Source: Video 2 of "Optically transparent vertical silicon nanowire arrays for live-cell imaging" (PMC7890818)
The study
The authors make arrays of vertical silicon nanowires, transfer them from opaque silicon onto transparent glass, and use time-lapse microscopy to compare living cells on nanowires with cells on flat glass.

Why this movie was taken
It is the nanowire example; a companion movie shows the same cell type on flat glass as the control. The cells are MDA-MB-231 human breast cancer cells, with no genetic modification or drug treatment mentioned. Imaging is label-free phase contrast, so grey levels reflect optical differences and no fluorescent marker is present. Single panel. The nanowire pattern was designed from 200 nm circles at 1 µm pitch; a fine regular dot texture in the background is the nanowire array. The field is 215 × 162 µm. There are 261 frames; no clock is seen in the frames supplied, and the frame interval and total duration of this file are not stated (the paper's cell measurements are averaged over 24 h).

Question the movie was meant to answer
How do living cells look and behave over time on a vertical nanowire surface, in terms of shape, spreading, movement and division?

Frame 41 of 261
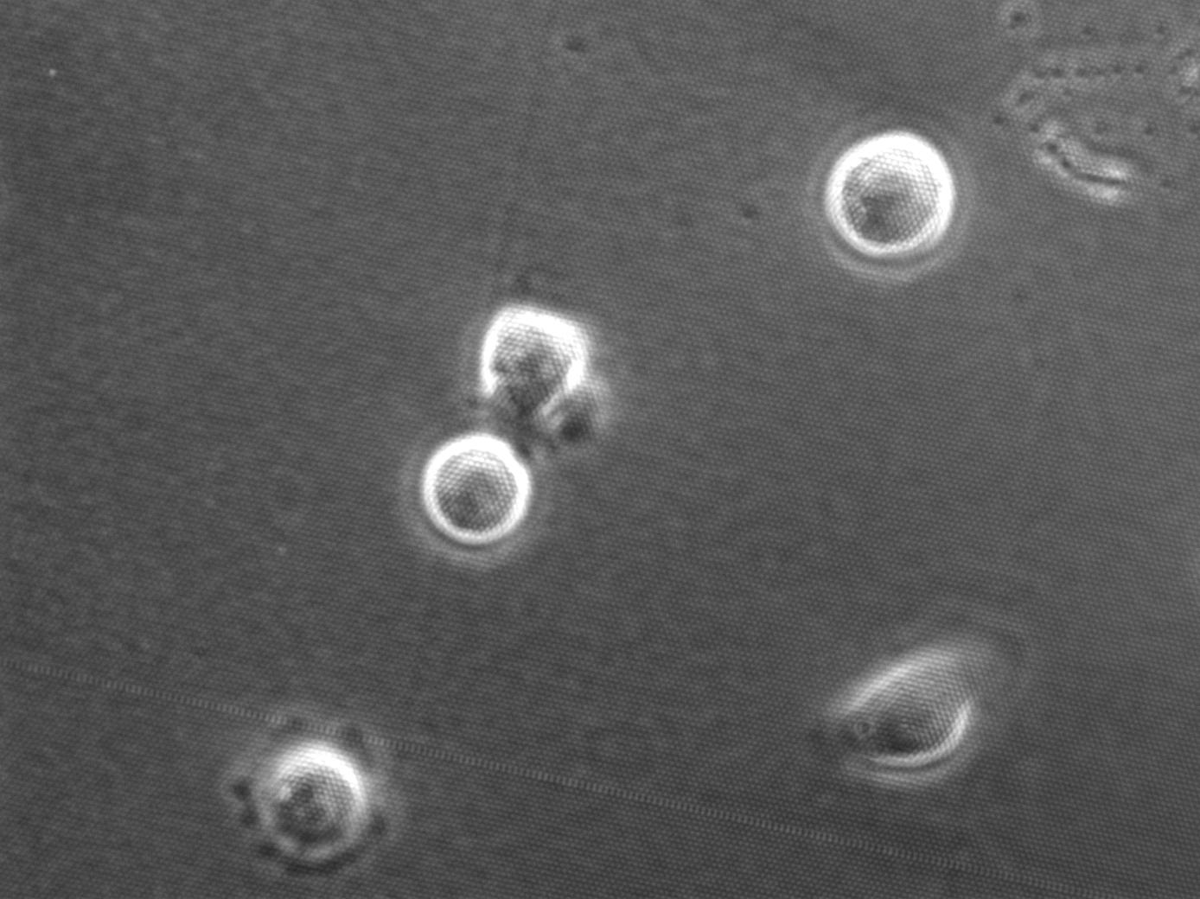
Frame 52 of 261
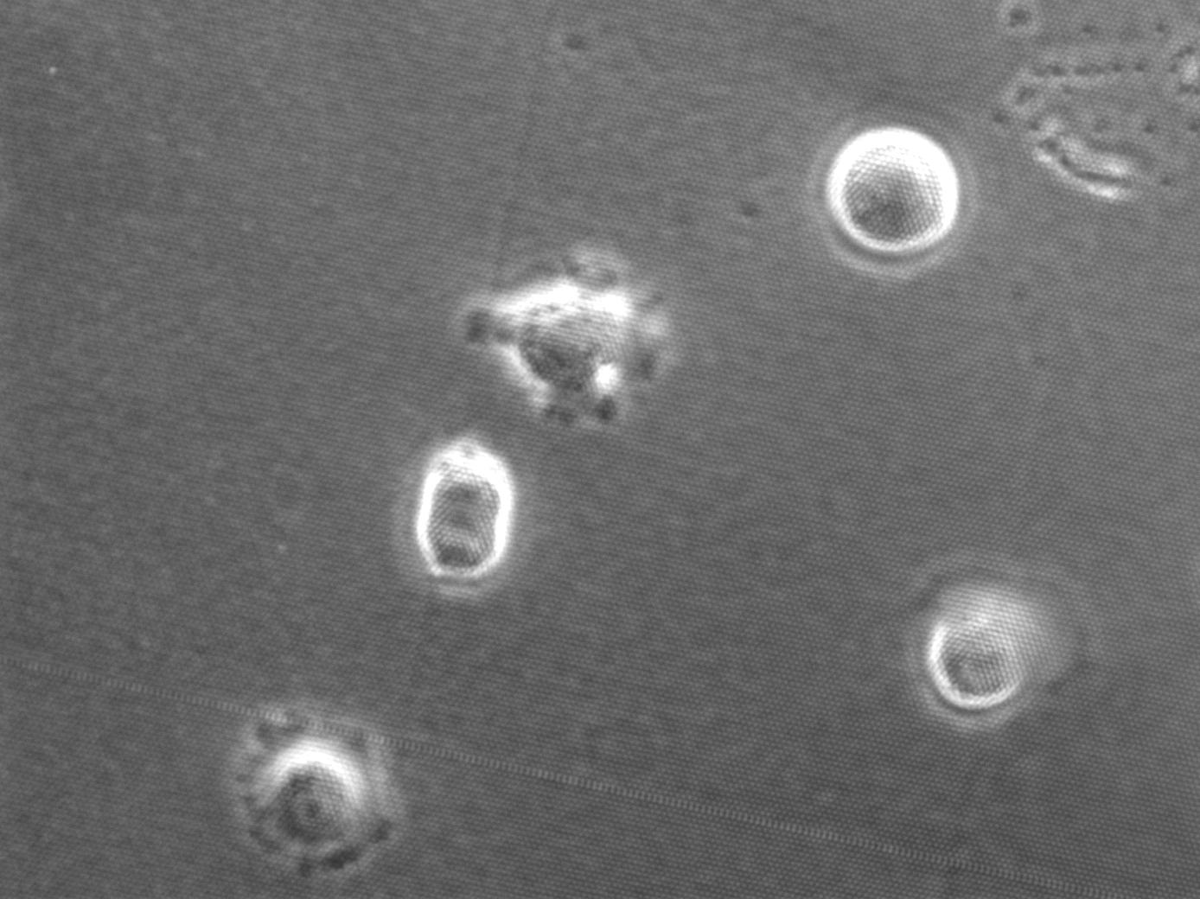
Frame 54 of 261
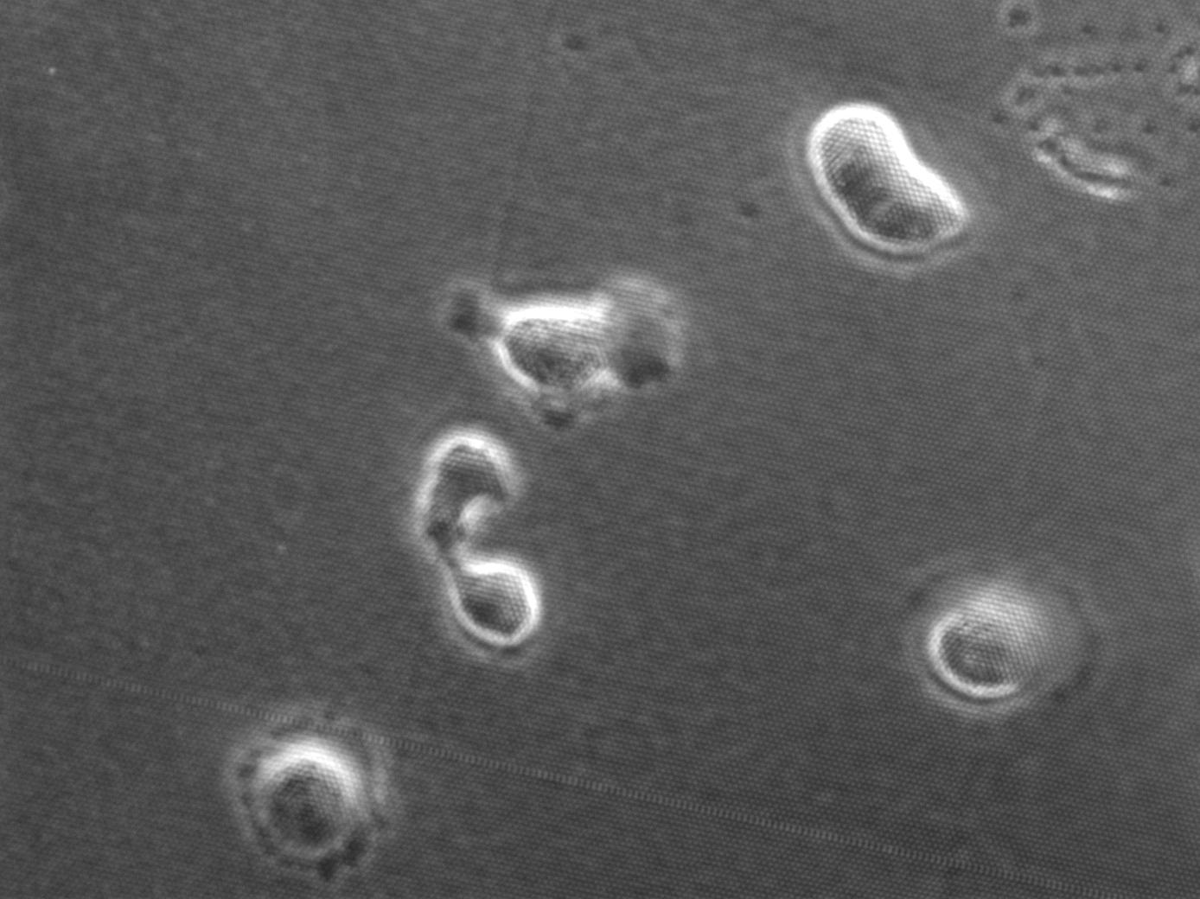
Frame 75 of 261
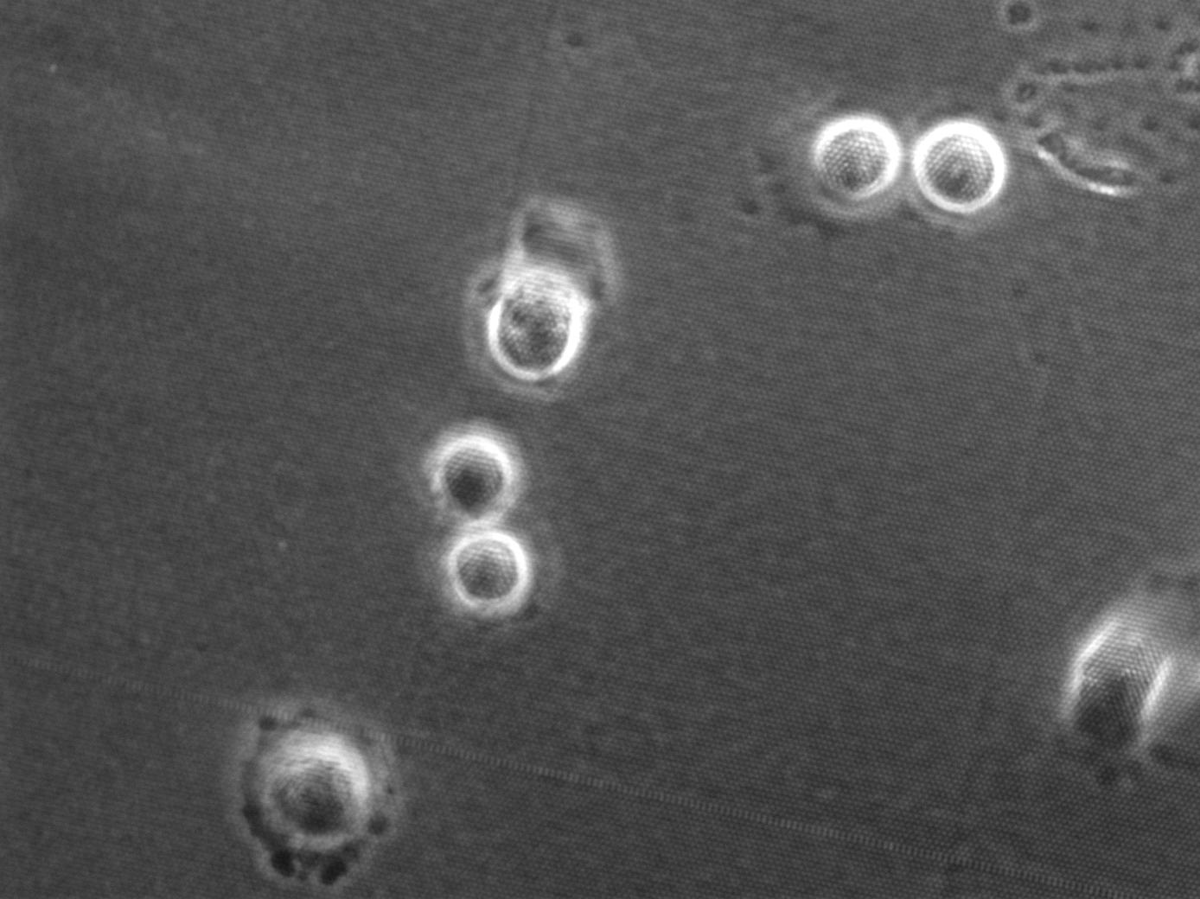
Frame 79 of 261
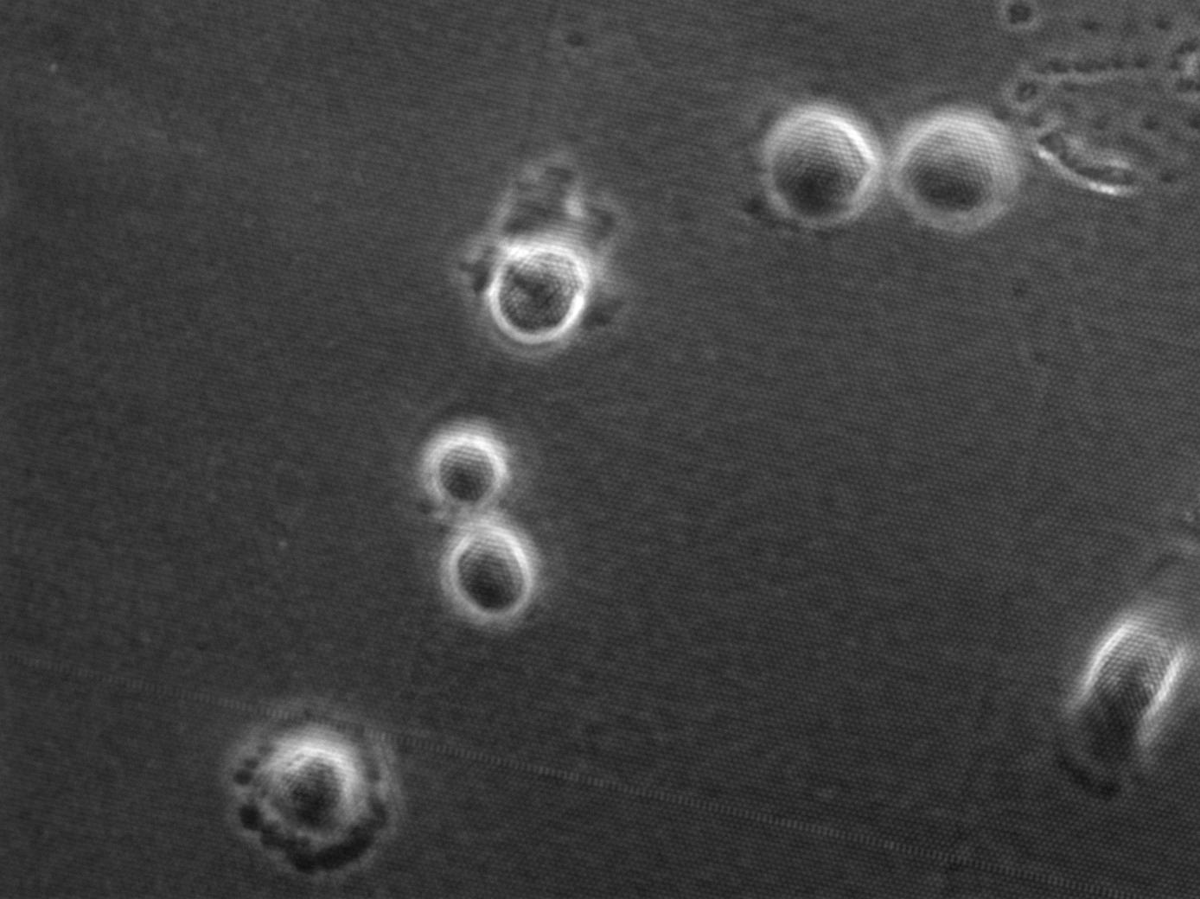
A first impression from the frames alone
Two protrusion types: ragged dark pads with little travel, and smooth shadowed fans with sustained crawling. Seen: in the same frames (45, 97, 133) the central cell has a crisp round body with jagged, phase-dark pads that keep changing sides. The lower-right cell is blurred, relief-shaded and elongated behind a smooth fan. The newcomer enters at frames 142-149 with a ragged, speckled edge and later has a broad smooth fan (179-214), as if one cell switched type. Inference: some cells may sit on the wire tips with edges pinned wire by wire, while others sink between wires or bridge them smoothly and gain better traction. Established: cells on vertical wires can rest on the tips or conform down to the base. The notes treat these as individual differences and never as two contact states. Focus drift or sample tilt could contribute, but the central and lower-right cells contrast within single frames.

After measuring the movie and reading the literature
Ragged and smooth cell edges can interchange
Breast cancer cells on nanowires show ragged dark pads and smooth fans, but one wire cell and one plain-glass cell were each seen making both, and one ragged-pad cell crawled far while another stayed put, so the movie does not support two ways of sitting on the wires, although contact itself could not be tested.

What this movie cannot test comes first: whether a cell sits on the wire tips or between them, and how often each protrusion form occurs on wires and on glass. There are no depth data, and there is one usable field per surface.

The two forms are real. The central cell is round with jagged dark pads that change side, while the lower-right cell drags a shaded body behind a thin fan.

They do not divide the cells cleanly. One of the two focal cells, the lower-right one, clearly makes both: a fan early, compact dark pads at frames 171-206, the latter after the wires had gone out of focus. The central cell stretches behind a lobed veil at 24-32 but never shows a clean fan in the frames viewed. The one newcomer does not switch; its ragged rim moves outward as the edge of its fan. Against this reading, the bottom-left cell keeps dark pads at 45-120, shows no fan in ten sampled frames and hardly moves (3.2 um net).

The travel contrast is real but limited. In frames 27-66 the central cell ends close to where it began while the lower-right cell travels 33-35 um. Tracker and reading by eye agree that individual five-frame steps are similar, about 6-7 um on average, so the difference is in keeping direction. Later the central cell, still with pads, crosses 61 um in frames 79-157. Of two cells with lasting pads, one travelled and one did not.

On flat glass, cells have jagged dark-rimmed lamellae, and one cell goes from fan to lobed dark pads and back to a fan in frames 52-63. Wires are therefore not needed for either form. The glass episode is short, however, and the central cell's pads last far longer.

Focus matters. Lattice contrast falls about five-fold by frame 177 and differs about two-fold across frame 97, which probably adds to the difference in crispness.

I read the forms as states of ordinary lamellipodial and ruffling motility (0.7). A wire effect on how long pads last remains possible (about 0.3). The nearest opened paper, PMC3541134, already shows contact varying between fixed cells on one substrate, and PMC4686997 ties motility to wire density. The source paper's Fig. 3 labels ragged lamellipodia on both surfaces, and its figures do not group cells by protrusion. Nothing new is established.

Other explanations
1. Two contact states (tips versus sunk). For: contact varies between cells on one substrate (PMC3541134); the bottom-left and central cells could be a persistent type. Against: both forms on glass, both in LR. Lattice contrast under hand-placed windows is mixed (fans 7.5, 4.3, 4.7 against local background 5.4-6.2, 4.4-5.5, 5.1-5.5; pads 2.0, 4.6, 3.1, 1.7, 2.3, 3.1 against about 1.2-4.3) and decides nothing. Not excluded: about 0.08.
2. Wires shift an ordinary repertoire towards lasting lobed pads and poor direction-keeping. For: 2 wire cells with lasting pads against one brief glass episode; smaller area and lower speed on wires (Fig. 4). Against: one field per surface; one glass cell is also round and stationary (net 2.5 um over frames 60-200). About 0.3; can hold together with the best explanation.
3. Focus or tilt alone. For: about five-fold contrast loss and the within-frame gradient. Against: pad shapes change side between frames while focus hardly changes, and fans and pads are both seen before focus is lost. About 0.07; it probably adds to crispness and blur.
4. Blebbing or dying cells. Against, for the central cell: flat irregular pads and 61 um of travel. The bottom-left cell could be unwell; not tested. About 0.07 overall.

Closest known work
Nearest opened: PMC3541134 (passages), FIB-SEM of 10 fibroblasts on silicon nanograss; cells lie on top, are indented or engulf wires, varying from cell to cell on one substrate. Same: mixed contact states. Differs: fixed cells, denser wires (4.5-9.6 per um2), no live protrusions.
PMC4686997 (passages): fibroblasts immobile at 0.1 and 1 wires/um2, motile on top at 4/um2. Same: contact regime tied to motility. Differs: regime set by density, other cells and wires.
PMC8443752 (passages): live U2OS cells on polymer nanopillars fall into three spreading and adhesion regimes, suspended on dense arrays. Differs: actin and adhesion imaging, no pad-fan interchange.
PMC4282547 (not opened, abstract): reduced fibroblast motility on wires.
PMC7890818 (source, opened): ragged lamellipodia on both surfaces.
Left as new: nothing established; only an untested hint that wires prolong lobed protrusions.

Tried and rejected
First segmentation printed nothing and was rerun. The automatic dark-pad counter was discarded: its overlay missed the central cell's pads at 45 and 97 and marked cell bodies as pads. The central track merged touching cells before frame 79; a watershed track replaced it, but its mark was off the body at 40 and 119, so frames 27-66 were re-read by eye at nine frames, which kept the result. Frames 79-157 were not re-read. Lattice under fans and pads was inconclusive. Pinning to single wires was not tested: 5 min sampling and the fading lattice do not allow it. Protrusion form was scored by eye, not blinded, on sampled frames.

